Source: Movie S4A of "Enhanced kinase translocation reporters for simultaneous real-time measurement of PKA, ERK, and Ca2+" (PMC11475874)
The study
The authors build fluorescent kinase translocation reporters (KTRs) for the kinases PKA and ERK and test them in living cells. A KTR carries nuclear import and export signals; phosphorylation by its kinase is designed to weaken import, so the cytoplasm/nucleus (C/N) ratio of fluorescence is the readout.

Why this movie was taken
To test two reporters in the same cells. HEK293 cells stably co-express ePKA-KTR1.2/tdTomato, eERK-KTR1.2/emiRFP670 and the ER marker ER-mTagBFP2. One channel is shown, in orange: probably the PKA reporter, but the file does not say, and it could be the ERK reporter. Additions per the figure legend: forskolin (Fsk, activates adenylate cyclase and so PKA) at 3 min, EGF (activates the ERK pathway) at 23 min, H89 (PKA inhibitor) at 50 min, VX11e (ERK inhibitor) at 75 min; labels in the frames name the drugs. Widefield, 20× objective, 37 °C, one frame per minute; printed clock (h:min:s) 00:00:00 to 01:38:00. Single panel; no scale given.

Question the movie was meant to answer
Does the distribution of the reporter between nucleus and cytoplasm change after each addition, and if so when and in which direction?

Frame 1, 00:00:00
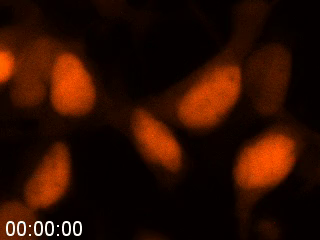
These HEK293 cells carry a reporter that shuttles continuously through the nuclear pores, so its location reflects the balance between import and export. When its kinase is quiet, import wins; phosphorylation is designed to weaken import, letting export shift the reporter into the cytoplasm. For PKA, forskolin should drive adenylate cyclase to make cAMP, which frees PKA's catalytic subunits from their regulatory subunits; H89 should then block them. For ERK, EGF should act through its receptor, Ras, Raf and MEK, and VX11e should block ERK itself. Giving the drugs in sequence therefore tests which kinase this reporter obeys: an exit after forskolin would point to PKA, one only after EGF to ERK.

Before any addition, the reporter sits mostly in the nuclei, which stand out as smooth, filled ovals, while the surrounding cytoplasm and the tapering cell processes are only faintly visible. Import is thus dominating, as expected if the kinase's basal activity is low, whichever of the two it is. The faint darker patches inside some nuclei are probably nucleoli that partly exclude the reporter. Neighbouring cells differ severalfold in brightness, probably mainly through expression level, so each cell's C/N ratio matters more than its total signal.

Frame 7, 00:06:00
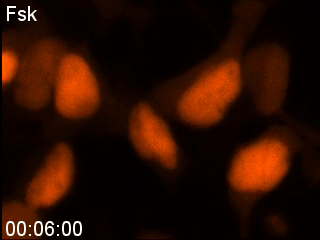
The reporter has not left the nuclei about three minutes after forskolin: each nucleus is still far brighter than its own cytoplasm, in dim and bright cells alike, so import still dominates.

Forskolin has nevertheless reached its target. In the companion movie of these same cells over the same minutes, the other reporter is already leaving the nuclei, whose signal has fallen by roughly a tenth to a fifth by 6 minutes. That prompt response to forskolin is what a PKA reporter should do: cAMP frees the catalytic subunits, phosphorylation weakens import, and export takes over. The reporter shown here stays put, so it is very probably the ERK reporter, whose kinase forskolin has not visibly activated. The identity rests on behaviour, because the file does not name the channel.

The cytoplasm of the cell with the long process and of the brightest cell, if anything, fades slightly around the forskolin addition. Forskolin may be lowering a small basal ERK activity, but a thinning of the cells would look the same. The nuclei shift and bend slightly, and one gains a shallow indentation, probably from ordinary cell movement, since it began before forskolin.

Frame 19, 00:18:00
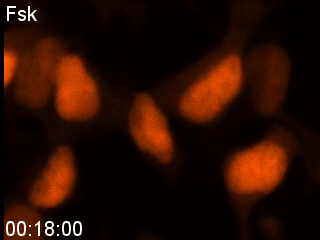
The reporter is still held in the nuclei fifteen minutes after forskolin, so import continues to outweigh export. In every cell the nucleus stays far brighter than the faint cytoplasm and processes, and no cell shows a lasting rise in cytoplasmic signal.

A weak forskolin response can now be set aside as the reason. By 18 minutes the other reporter in these same cells has moved so far out that several nuclei, including that of the cell with the long process, are darker than the cytoplasm around them. PKA is therefore active enough to move its own reporter, while the one shown here ignores it, as expected of an ERK reporter whose kinase has not been stimulated.

Forskolin has thus not activated ERK enough to move the reporter. In two cells the ratio of cytoplasm to nucleus dips slightly by about 10 minutes and then drifts back, which could be a small fall in basal ERK activity or a change in cell thickness; a reporter that is already nuclear leaves little room to see such a fall. EGF at 23 minutes is the next test. The nuclei only drift and reshape slightly, probably with ordinary cell movement.

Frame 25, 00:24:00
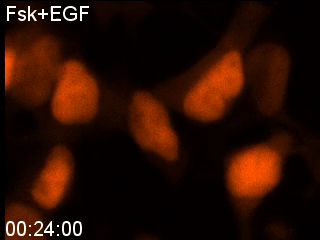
The reporter stays nuclear through the full twenty minutes of forskolin alone. In the companion movie of the same cells the PKA reporter has by now largely emptied from several nuclei, so PKA is active without moving this reporter.

Within about a minute of EGF, the cells abruptly change shape after several nearly still minutes: one nucleus shortens and broadens, another rounds up, losing about a tenth of its projected area, and the indented one folds more deeply. EGF receptor signalling to Rac, Rho and actin can remodel cells this fast, so the cytoskeleton is probably pulling on the nuclei. Adding liquid may contribute, since each addition in this movie causes a small jump, but the jump at EGF is about twice that at forskolin, and the same holds in a companion movie where EGF was given first.

The long process of the cell with the indented nucleus brightens by about half in that one minute. The PKA reporter in the same process brightens at the same moment, so this is thickening or refocusing rather than exit. Nuclei still dominate everywhere, as expected while Ras, Raf and MEK activate ERK and phosphorylated reporter has yet to accumulate outside.

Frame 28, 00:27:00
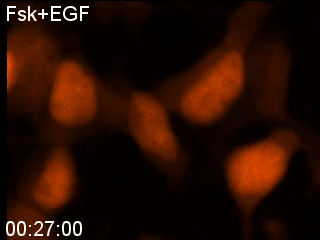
The reporter has begun leaving the nuclei within about four minutes of EGF, so export now outpaces import. The nuclei dim minute by minute from about 25 minutes, and by 27 the cytoplasm beside the indented nucleus and around the brightest nucleus clearly brightens. Bleaching would dim both compartments. Flattening could thin and dim the nuclei, but a reciprocal shift in several cells fits translocation better.

This is the response expected of the ERK reporter: EGF receptors probably drive Ras, Raf and MEK to activate ERK, whose phosphorylation of the reporter weakens its import. Active PKA has not blocked that route, because the PKA reporter in these same cells is still out of the nuclei at this time.

The shift is only partial. Most nuclei remain brighter than their cytoplasm, as expected while a large nuclear pool drains through the pores, but the dimmest nucleus has nearly merged with its surroundings. The deep fold has relaxed and the brightest nucleus has broadened, so cell shape is still changing.

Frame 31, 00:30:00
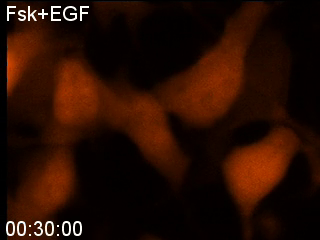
Export keeps outpacing import, and about seven minutes after EGF the reporter has made roughly half of its eventual move out of the nucleus in most cells, slightly more in the cell with the long process. There the nuclear outline fades minute by minute while the process brightens, until little more than a darker patch, probably a nucleolus, stands out within the nucleus. The brightest cell's nucleus likewise blends into its filling processes. Because one compartment loses what the other gains, this is translocation rather than bleaching or flattening alone.

ERK activity is therefore probably still high, keeping reporter phosphorylated faster than phosphatases reset it while the nuclear pool drains. The cells are not quite synchronous: one nucleus on the far side of the group still stands out clearly from its cytoplasm, though it is only a minute or two behind the others. Its ERK response may be slightly weaker or later, or its transport slower. Widefield light from cytoplasm above and below the nuclei can hide further nuclear loss, so even brightness need not mean equal concentration.

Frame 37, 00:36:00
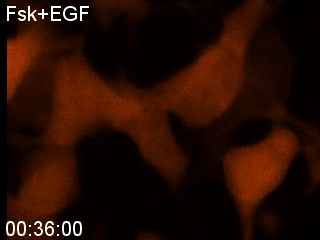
The lagging cell on the far side of the group has now caught up: its reporter drains from the nucleus into the cytoplasm, and the sharp nuclear edge still visible at 30 minutes is nearly gone by 33 to 34. Its cytoplasm fills in beside and below the nucleus as the nucleus dims, which again indicates translocation. A slightly late or slow response now fits better than a weak one.

The neighbouring elongated cell also loses its nuclear excess, and the cytoplasm where these two cells meet becomes brighter than the nuclear regions on either side. Export may have pushed C/N above one there, though overlapping or thicker cytoplasm could add light.

Exit slows after about 34 minutes and is more than nine-tenths complete by 36, so export and import are nearing a new balance. No reporter visibly returns to the nuclei thirteen minutes after EGF, so ERK is probably still active enough to outpace the phosphatases.

Most nuclei have only evened out with their cytoplasm. In the companion movie of other cells given EGF before forskolin, the nuclei became darker than the cytoplasm within about a quarter of an hour. Active PKA may therefore be restraining ERK here, as cAMP-raising agents can by preventing Raf-1 activation in some cells (reviewed in PMC2374321), although different cells and expression levels could also explain the difference.

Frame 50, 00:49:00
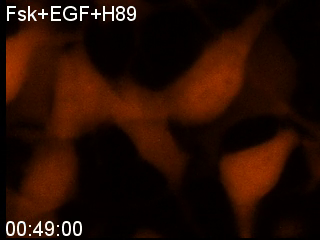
The reporter begins returning to the nuclei in several cells together, so import is regaining ground. Distribution stays on a plateau to about 40 to 43 minutes. C/N then turns down at about 43 to 44 in the cell with the long process, in the late responder and in the cell below it, and perhaps from 40 in the elongated cell. Only the cell with the long process shows it plainly by eye, as a brighter oval that is clear by 45 while the process dims. Its cell body also narrows, so greater thickness could add some central brightness. In the brightest cell the nucleus barely gains, although its side lobe starts to fade.

The turn coincides with the H89 label, present from 44 minutes. The PKA reporter in these same cells also starts returning at that minute, so H89 was acting by then rather than at the legend's 50. Blocking PKA should if anything release ERK, so an H89 effect on this reporter would have to come from other targets; in vitro it inhibits MEK2 by about half (PMC6391403).

Adaptation is the alternative: receptor downregulation, feedback and phosphatases may be catching up about twenty minutes after EGF. The timing cannot separate the two, and the slight early decline in one cell favours adaptation.

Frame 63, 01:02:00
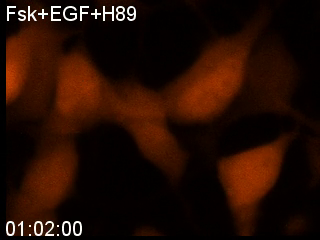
Return to the nuclei continues steadily in most cells, so import is overtaking export as the reporter's phosphorylation falls. The late-responding cell regains reporter gradually throughout; its nucleus becomes visible by about 56 minutes and sharpens, while the cytoplasm below it and toward the junction dims, a reciprocal change that bleaching or cell movement alone would not explain. By 62 minutes roughly half to four-fifths of the eventual return is complete in this cell, the elongated cell, the cell below the late responder and the cell with the long process. The brightest cell is the exception: its nucleus has barely brightened, and its shrinking side lobe reflects at least partly a withdrawing process, since the PKA reporter fades there too.

ERK activity is therefore probably falling more than half an hour after EGF, and phosphatases are resetting the reporter. H89 may contribute through off-target kinases rather than through PKA. Yet the EGF-first companion movie shows a partial return of comparable size over some twenty minutes with EGF and forskolin alone, so H89 is not required: adaptation, or restraint of ERK by PKA, can do this too. With much of the return already made, VX11e will have limited room to show its effect, mainly in the brightest cell.

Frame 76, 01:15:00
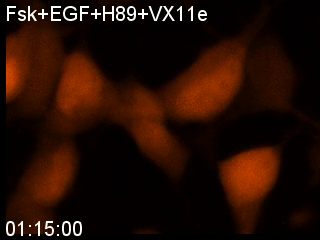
The reporter keeps returning to the nuclei, and most of this return precedes VX11e. Between 62 and 68 minutes the nuclei of the elongated cell, the late responder and the cell below it go on brightening as their cytoplasm dims. The brightest cell finally joins in: its nucleus begins to emerge as a rounded, brighter body by about 64 to 66, after its side process has almost withdrawn. By 68 minutes some seven- to nine-tenths of the eventual return is complete in every measured cell except the brightest.

The VX11e label is present from 69 minutes. In that single minute the nuclei sharpen and brighten by a few percent in nearly every cell, but a jump of this kind accompanies every addition, so cell shape or focus could explain it. Afterwards the brightest cell and the cell below the late responder continue to gain at about their earlier pace, while the others level off.

VX11e competes with ATP in ERK's catalytic site (PMC10972564), so it should leave phosphatases unopposed on the reporter. The continued return is compatible with that, yet no general quickening separates it from the decline already under way; the reporter's identity rests on the EGF and forskolin responses instead. Some reporter is still cytoplasmic, so the return is incomplete.

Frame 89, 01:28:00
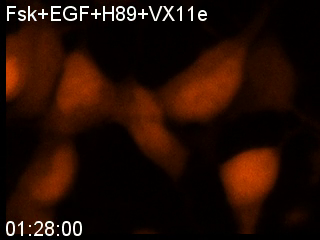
The reporter's return to the nuclei has slowed almost to a standstill, so import and export are probably nearing a new balance. In the cell with the long process, the nucleus separates slightly better from the surrounding cytoplasm by 82 to 88 minutes. The brightest cell's nucleus gains only a few percent and the late responder hardly changes, and both still hold visible reporter outside the nucleus.

No change of pace marks 75 minutes, the legend's time for VX11e, so nothing here supports that time over the label's 69. In most cells the nuclear excess remains weaker than before EGF. Some ERK activity or slow dephosphorylation may persist, but thicker cytoplasm above and below the nuclei would also mask recovery in widefield, so incomplete return does not prove incomplete ERK inhibition.

The nucleus of the cell below the late responder becomes kidney-shaped, recognisably from about 78 minutes and most clearly by 88. It also brightens slightly, but its cytoplasm does so too and C/N stays level. Its cytoskeleton is probably pressing on it; this is a shape change, not evidence of further import.

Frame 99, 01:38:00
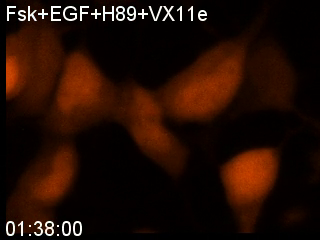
The reporter's distribution holds steady over these last ten minutes, so import and export have probably reached a balance under the combined drugs. Nuclei stay brighter than their cytoplasm in the late responder, the kidney-shaped cell below it and the cell with the long process, yet reporter is still visible outside each. Any slight dimming affects nucleus and cytoplasm alike, which suggests bleaching or focus rather than transport.

A plateau almost half an hour after the VX11e label appears argues against a return that is merely slow. Residual phosphorylation, some export of unphosphorylated reporter, or out-of-focus cytoplasm could each explain why the nuclear excess in most cells stays below its starting level.

Over the whole movie, the reporter showed no exit after forskolin although PKA's reporter responded in these same cells, left the nuclei within minutes of EGF, and began returning in several cells at about 44 minutes, when the H89 label appeared. Most of the return was over before VX11e, which brought no clear change of pace. That sequence fits the ERK reporter. Adaptation, PKA's restraint of ERK and H89's off-target effects remain entangled in the return, because no cells lacking H89 were followed at this drug order.

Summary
These HEK293 cells shuttle the reporter through their nuclear pores; its kinase is designed to weaken import, so active kinase shifts it outward. At 0 min import dominated and nuclei far outshone cytoplasm. Forskolin (label from 4 min) caused no visible exit over twenty minutes, although in the companion movie of the same cells the PKA reporter was leaving by 6 min. After EGF (label from 24 min), cells changed shape at once and reporter was clearly leaving by 27. Exit was about half complete by 30 and more than nine-tenths by 36, ending nearly even. EGF receptors probably acted through Ras, Raf and MEK to activate ERK.

Return began in several cells together at about 43 to 44 min, when the H89 label appeared, and proceeded gradually as phosphatases probably overtook falling ERK activity. The brightest cell followed only at about 64. By 68 min most of the return was complete in the other cells. VX11e (label from 69) brought no clear change of pace, and a plateau followed. At 98 min nuclei were again brighter than cytoplasm, in most cells less so than at the start.

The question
Forskolin produced no visible shift outward (0 versus 23 min), and this was not for lack of PKA activity. EGF moved the reporter from nucleus to cytoplasm, clearly within about four minutes (24 versus 36). During H89 it went back toward the nucleus (43 versus 68). That return may be adaptation to EGF, restraint of ERK by PKA, or an H89 off-target effect: in the companion movie with EGF given first, a comparable partial return occurred under EGF and forskolin without H89. Around VX11e the last part of the return was completed (68 versus 98), without a quickening that could be assigned to the drug. Labels precede the legend's times for both inhibitors; the PKA reporter's return from 44 min supports the label for H89.

The channel is very probably the ERK reporter, because the other reporter in the same cells follows forskolin and H89. Out-of-focus cytoplasm prevents exact C/N ratios.

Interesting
First, cells changed shape within about a minute of EGF, before reporter exit: nuclei folded or rounded. Every addition causes a small jump, but EGF's is about twice forskolin's whichever comes first, so growth factor signalling to Rac, Rho and actin is a likely cause. Confidence is moderate; vehicle addition, Rac or MEK inhibition and an actin marker would test it.

Second, with forskolin already present, EGF only evened the reporter out, whereas in the EGF-first companion movie nuclei became darker than cytoplasm and began refilling once forskolin was added. PKA may restrain ERK in these cells. Confidence is low to moderate, since different cells are compared and adaptation also occurs; EGF alone for the full time, and C/N tracking in many cells, would test it.

Third, most of the return came before VX11e. H89 can hit kinases other than PKA (PMC6391403), so it may have lowered ERK signalling itself. I am fairly sure of the timing, not its cause. EGF with forskolin but no H89, a second PKA inhibitor and phospho-ERK staining would distinguish adaptation from an H89 effect.

